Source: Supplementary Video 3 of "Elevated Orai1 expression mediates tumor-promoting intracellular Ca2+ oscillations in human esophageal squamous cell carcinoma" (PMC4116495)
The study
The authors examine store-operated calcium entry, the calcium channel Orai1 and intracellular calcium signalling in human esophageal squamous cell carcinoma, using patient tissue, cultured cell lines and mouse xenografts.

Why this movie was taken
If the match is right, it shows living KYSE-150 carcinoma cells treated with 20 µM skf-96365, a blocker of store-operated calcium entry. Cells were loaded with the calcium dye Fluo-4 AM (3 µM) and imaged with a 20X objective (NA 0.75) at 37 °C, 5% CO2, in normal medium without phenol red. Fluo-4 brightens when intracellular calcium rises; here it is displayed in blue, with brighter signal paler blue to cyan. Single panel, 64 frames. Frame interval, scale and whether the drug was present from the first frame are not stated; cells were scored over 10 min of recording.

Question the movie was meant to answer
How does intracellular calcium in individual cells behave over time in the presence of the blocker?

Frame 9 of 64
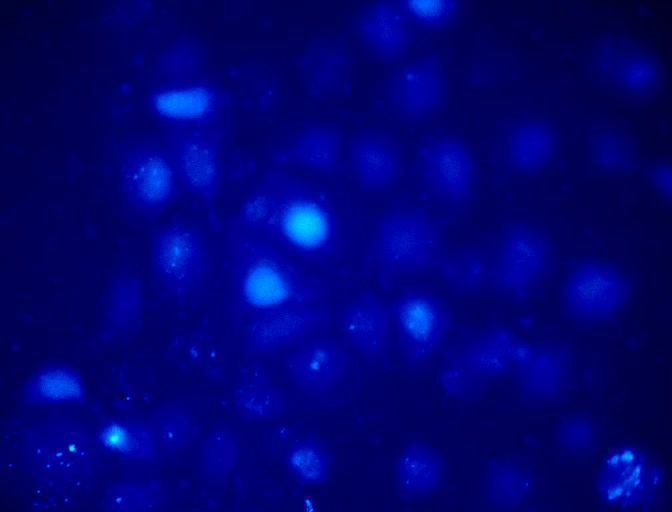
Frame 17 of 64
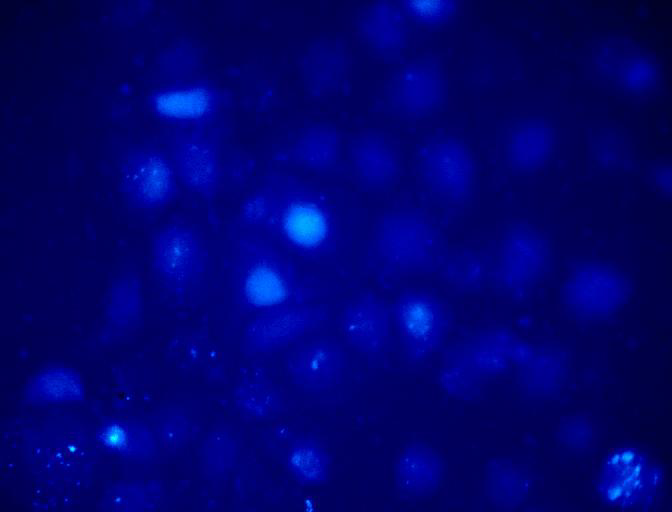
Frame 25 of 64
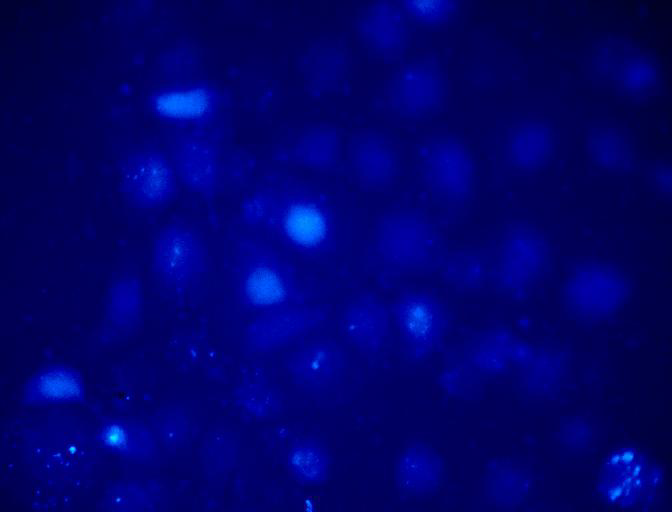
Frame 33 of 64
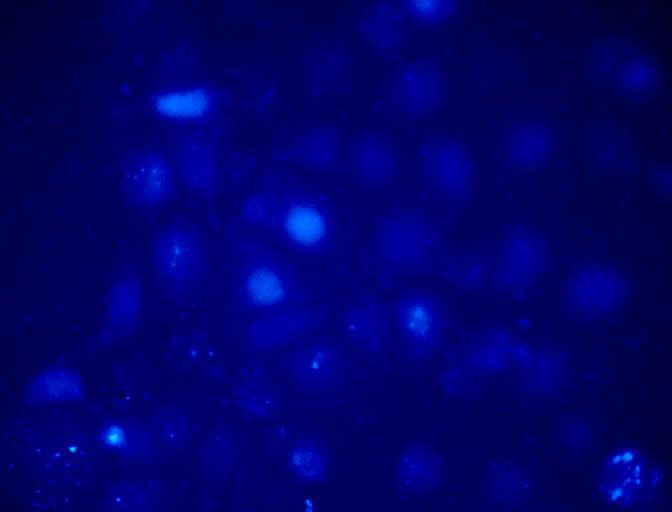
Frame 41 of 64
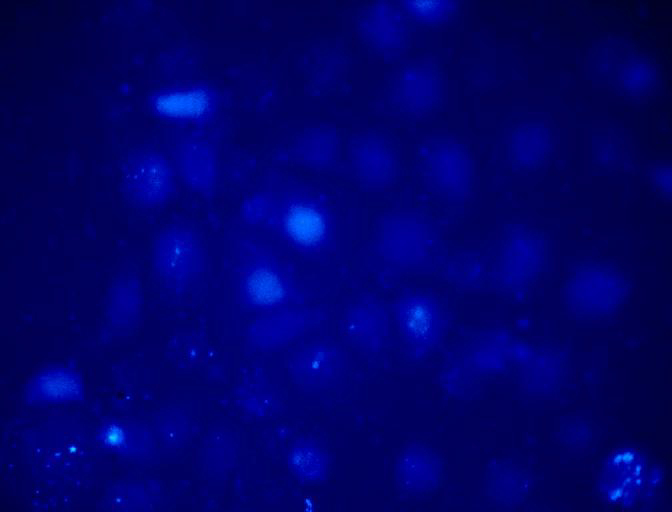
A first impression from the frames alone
The two faint neighbours may fire as a pair, with the outer cell usually first. The notes call all activity unsynchronised, but the peak times they record for these two cells largely pair up. Outer/inner peaks fall at 9/9, 14/14, 19/20, 23/25, 35/36, 41/42, 45/48, 54/55 and 61/60. Both also go quiet together at about frames 30-34. In most pairs the outer cell is level with or slightly ahead of the inner one; the last pair is reversed. The outer peak at 51 and the weak inner rise at 29 have no clear partner. This could be local coupling through gap junctions or released ATP, a shared local stimulus, or two parts of one cell. Coupling that persists with the blocker would suggest that store release paces the pair, but this is inference. The contact sheets are too coarse to confirm the timing, and out-of-focus light from one cell could leak into the other.

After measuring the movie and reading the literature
Two neighbouring flickering cells show no clear pairing
Two neighbouring cells each give repeated calcium flashes, but their flashes match up no more often than chance would give, although a slight tendency for the edge cell to go first cannot be ruled out.

First, what came out against my reading: my first draft had the lag sign reversed. The edge cell tends, weakly, to go first. The difference between outer-first and inner-first correlation has nominal p=0.02-0.03, in a test chosen after seeing the data, and the pair is among the top 5 of 50 neighbour pairs. Tests that the coupling claim needs but cannot be run are faster imaging, a membrane marker, and gap-junction or ATP block.

What is seen is two dim cells at the right edge that flash repeatedly, with 10 clear peaks in the inner and 10-13 in the outer. The first reader's times are right to about a frame, and the flashes stand well above cell-free patches. They are separate cells: when one flashes alone the other does not rise on average, so one split cell or leaking light is unlikely.

The pairing is not shown. Both flash every few frames, so loose matching makes any two such series look paired: the reader's 10 of 10 matches within three frames compare with 9.84 expected by chance. Stricter matches are also at chance, 2, 5 and 7 of 10 within 0, 1 and 2 frames. An outer flash is followed by an inner one within one frame in 5 of 12 cases, against 4.0 expected. Best correlation in the claimed direction does not reach significance (p=0.09-0.20). Peak order is 6 outer first, 2 level, 4 inner first of 12. Full coupling would have been found 92% of the time, but coupling of 60% of flashes only 53%. Strong coupling is unlikely; weak coupling is open.

Neighbours in general are not more alike than distant cells, here (50 pairs, p=0.90) or in s002 (113 pairs, p=0.70). s003 is too coarse in time to use and gave conflicting results; s004 has no oscillating cells by the main measure.

The suggestion that coupling survives the blocker rests on a doubtful label. The paper's blocker panel, Fig 4A, matches s004 by eye, and s004 is quiet while this movie is not. What this movie shows instead is unproven.

The figures and passages read in the source score single cells. Adjacent MDCK cells oscillating without coordination are already described (PMC13244296). My conclusion, about 82% likely and limited to this one pair, is two independent or nearly independent oscillators with similar intervals.

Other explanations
(1) Weak or intermittent coupling, outer leading by about one frame (gap junction, ATP or shared local stimulus). For: asymmetry p=0.02-0.03, post hoc; exact coincidences at frames 9 and 14; only 53% power at 60% coupling. Against: every test of matching is at chance, and at frames where only one cell flashes the other does not rise on average (below). Likelihood 0.13.
(2) One cell seen as two. At inner-only flashes 20,25,29,48,60 the outer changes +1.0,-1.4,-5.2,-6.0,+4.9 (mean -1.4, p=0.62); at outer-only flashes 5,35,41,45,51 the inner changes -3.0,-3.5,-0.7,-5.3,-1.8 (mean -2.9, p=0.76). The +4.9 at frame 60 is the rise to the outer peak at 61. Likelihood <0.02.
(3) Leaked out-of-focus light. Same evidence; the gap between the cells varies by only a few grey levels. Likelihood <0.02.
(4) Shared lamp or compression flicker. Cell-free discs vary by 0.7-0.9 grey levels. Likelihood <0.02.
Premise: the blocker assignment is doubtful. Fig 4A (skf-96365) matches by eye a region of s004; no numerical figure match could be run because figures are not in the sandbox. In the summed-intensity census 0 of 108 cells in s004 and 20 of 110 here have two or more transients. The second figure is threshold-dependent (6-43%). A colour-table inversion gave spurious plateau detections in both movies and was discarded. Whether this movie is HET-1A is a guess; I could not match its field to Fig 3A.

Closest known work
PMC13244296 (opened, passages) is nearest: asynchronous calcium oscillations among adjacent MDCK cells (6 cells, three samples). Same: neighbours flash without coordination. Differs: cell line, Fura-2, frame rate. Nothing is left as new here beyond another weak example. PMC4116495 (source, opened in passages): same recordings, single cells only. PMC8836083 (opened, passages): KYSE-150 Fluo-4 oscillations every 5 s under afatinib or RP4010; the passages give periods, not coupling. PMC6299091 (not opened, abstract opening only): gap-junction-linked synchronised oscillations in feather mesenchyme, the kind of coupling proposed.

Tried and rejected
The reversed lag sign in my first draft, and the a check lag windows that went with it, are withdrawn; a check replaces them. A neighbour excess in this movie (10 pairs, p=0.006) came from 4 pairs of discs on one object or its edge (the 125,303 / 106,335 case was checked); with a 45 px minimum distance it is gone (p=0.64 and 0.90). Colour-table inversion gave near-cell excesses in this movie (p=0.01) and s003 (p<0.001); in this movie it produced 4,992 plateau detections, so it is not usable, and s003 remains unresolved. Matching Fig 3A to a movie by eye failed. A check failed on a missing module.

